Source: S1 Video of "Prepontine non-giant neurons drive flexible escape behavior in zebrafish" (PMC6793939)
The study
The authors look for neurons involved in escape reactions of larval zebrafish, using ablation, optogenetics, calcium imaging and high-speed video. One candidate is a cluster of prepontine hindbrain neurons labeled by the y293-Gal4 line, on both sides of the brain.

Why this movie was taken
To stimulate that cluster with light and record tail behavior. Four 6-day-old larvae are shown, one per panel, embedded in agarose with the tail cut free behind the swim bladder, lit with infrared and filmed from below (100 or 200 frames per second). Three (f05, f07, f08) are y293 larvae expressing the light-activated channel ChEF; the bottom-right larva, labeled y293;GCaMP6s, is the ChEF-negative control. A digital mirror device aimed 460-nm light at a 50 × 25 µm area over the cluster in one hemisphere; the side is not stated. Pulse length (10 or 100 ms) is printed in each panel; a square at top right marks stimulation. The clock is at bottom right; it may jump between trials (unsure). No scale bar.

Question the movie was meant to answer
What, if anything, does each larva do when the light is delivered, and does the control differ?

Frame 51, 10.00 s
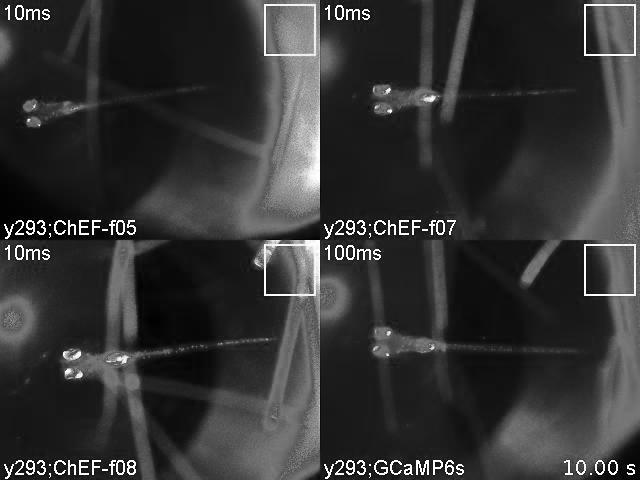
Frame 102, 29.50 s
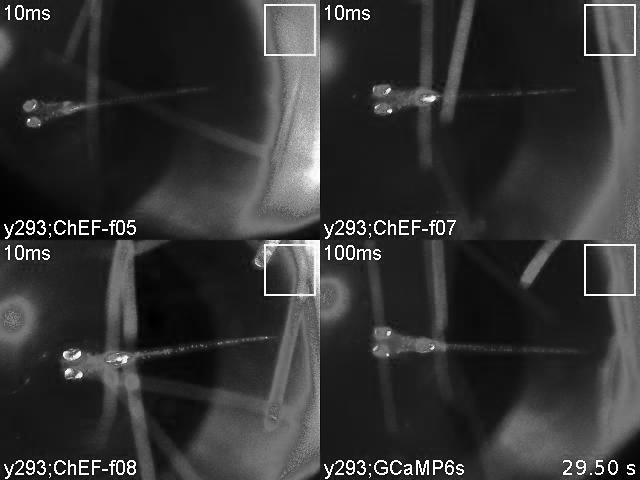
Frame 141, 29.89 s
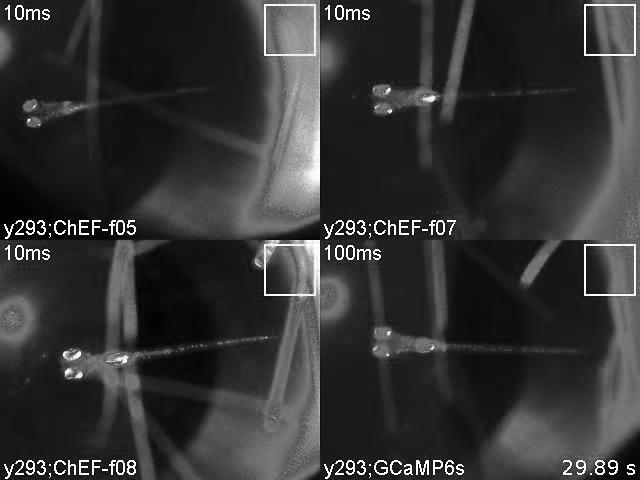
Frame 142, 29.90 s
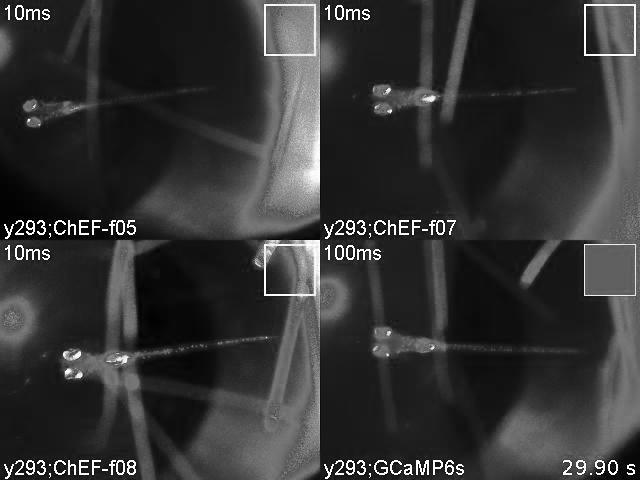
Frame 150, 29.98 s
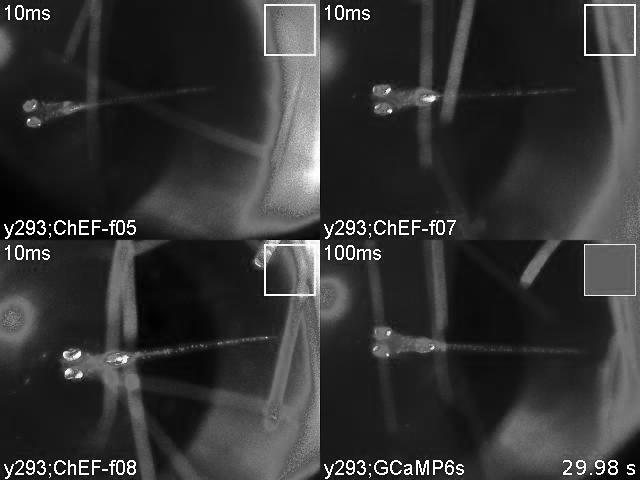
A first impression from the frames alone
A 10 ms activation is followed by movement only 50 to 330 ms later, far outlasting the light. Seen: tails stay straight long after the pulse, then move abruptly. Delays are about 50 ms (f05, trial 1), 160 ms (f07, trial 1), 330 ms (f08, trials 1 and 2), 200 ms (f07, trial 2), and 190 and 240 ms (f08 and f05, trial 3). Established: Mauthner-driven escapes begin much faster, and ChEF should close well before most of these movements. Inference: something must hold or accumulate the signal, such as prolonged y293 firing, recurrent hindbrain activity or a slow premotor integrator. Indirect visual sensing of scattered light is an alternative, because visually evoked movements are also slow; one control larva argues against it only weakly.

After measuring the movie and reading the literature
Brief brain stimulation moves tail after long delay
In three fish larvae, a 10 ms flash on a small hindbrain cluster was followed by tail movement in 9 of 12 trials, about 50 to 330 ms later and differently from trial to trial; what fills the wait was not recorded.

A larva's tail stays still after a 10 ms flash on its prepontine neurons, then moves suddenly. What happens in the brain during that wait was not recorded, and the tests that would show it (recordings, varied pulse strength, blind larvae) cannot be run on this movie.

The delay itself is clear. Nine of twelve ChEF trials, in three of three larvae, are followed by movement: 50, 240 and 160 ms in f05; 160 and 200 ms in f07; about 260-330, 200-300, 190 and 240 ms in f08. Three trials fail. One responding trial, f08 trial 4, has no drawn pulse, so eight of eleven is the strict count. The first reader missed the failures and overstated one delay. The control larva never moves in four trials, despite a flash ten times longer. Frame-to-frame change finds no movement before any flash; a second detector flags only the tail of f08 slowly settling. No stimulation light is visible, so timing rests on the authors' square.

Stray light is a fair rival, since opsin-free restrained larvae swim about 316 ms after blue light, and five of our nine responses look like swims. The paper's controls argue strongly against it: none of 63 ChEF-negative trials, against 54.6% of 229. A slowly closing channel alone fits poorly with a fivefold range in one fish, but this is inference. I favor weak drive of part of the cluster, with excitation building up noisily before threshold. ChEF came from an injected plasmid, so few cells may have been driven. Single pretectal neurons trigger hunting after seconds and populations after 83 ms; opsin and light level shift V2a-evoked swimming; tadpole neurons show such build-up. Whether it occurs here is unknown.

The paper does not report this delay that I could find. Figure 3 shows response types and sides, and Figure 1 gives acoustic delayed escapes at 16-50 ms. Three of four large-bend responses here come later than that; the one at 50 ms does not. Four trials in restrained fish cannot carry a claim about how escapes are timed, particularly since embedding nearly abolishes acoustic delayed escapes (1.1% of trials). Long, variable delays after brief optogenetic drive are known, so this is a new case of a known kind. Delays falling below 50 ms with stronger drive would remove the puzzle.

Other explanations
1. Prolonged opsin current or slow charging to spike threshold in y293 cells alone, no network persistence (about 18%). For: opsin choice changes latency from 20 ms to over 1 s in V2a cells. Against: delay varies about fivefold in one larva (f05, 50 to 250 ms), hard for a fixed time constant alone (inference). Needs recordings.

2. Visual or other light response without ChEF (about 7%). For: opsin-negative restrained larvae swim 316 +/- 141 ms after blue light, overlapping these delays, and 5 of 9 responses here are swim-like. Against: 0 of 63 ChEF- trials, 0 of 4 here with a longer pulse, ipsilateral bias of C-starts. No blind or off-target test was found in the parts I read.

3. Spontaneous bouts (about 3%). For: clips are chosen as representative. Against: 9 onsets after the pulse, none before by frame-to-frame change; 0 of 63 in controls. The sign test (p about 0.004) treats nine events from three fish as independent and is weakened by clip selection.

4. Wrong pulse annotation or clock (about 7%). For: all squares end together, f08 trial 4 has none, clock spacing is 20 s against 60-90 s in Methods, no light leak. Against: one fixed error cannot make a 200 ms spread within a larva.

5. Rebound after inhibition, or response to light offset (about 5%). Untested.

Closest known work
Nearest: PMC6783268 (opened). DMD stimulation of a zebrafish pretectal population starts hunting at 83 ms, single cells at about 4 s. Same: slow start of behavior, faster with more cells. Differs: hunting, CoChR, light on for 4 s in the population test.

PMC6793939 (source, opened): same data; rate and side, not latency.
PMC10435232 (opened): 100 ms light on V2a reticulospinal neurons; mean latency 20 ms (KnChR), 109 ms (CrChR2), 1.2-1.6 s (GtCCR4), so movement can already outlast a short pulse.
PMC6292811 (opened): tadpole touch; swim delay median about 100 ms with recorded build-up in reticulospinal neurons. This is the mechanism proposed here, already known in frog.
PMC10545542 (opened): MLR electrical trains, delay 0.15 s at 1 uA, 1.22 s at 0.1 uA.
PMC7170653 (opened): spinal optogenetic swims 8 ms; visual swims 316 ms.
PMC9519051 (opened): ventral prepontine neurons, arrest; not this delay.

Left as new: only the delay values for this cluster, and their comparison with its acoustic latency.

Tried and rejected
The first detector overlapped the stimulus square in f07 and gave one-frame false responses at the pulse (frames 50, 151, 252, 353); I moved the ROI and required three frames in a row. A full pre-pulse scan flagged frames 306-312 in f08 trial 4, slow tail settling that frame-to-frame change does not flag. That check gives the same nine responding trials; in f08 trials 1 and 2 it gives the later main movement (330 and 260 ms), so onset there depends on the method. Light leak at the pulse: none in any panel. Steady change of delay across trials: not seen. C-starts earlier than swims (medians 175 and 240 ms): too few to claim. Repeated frames: none.

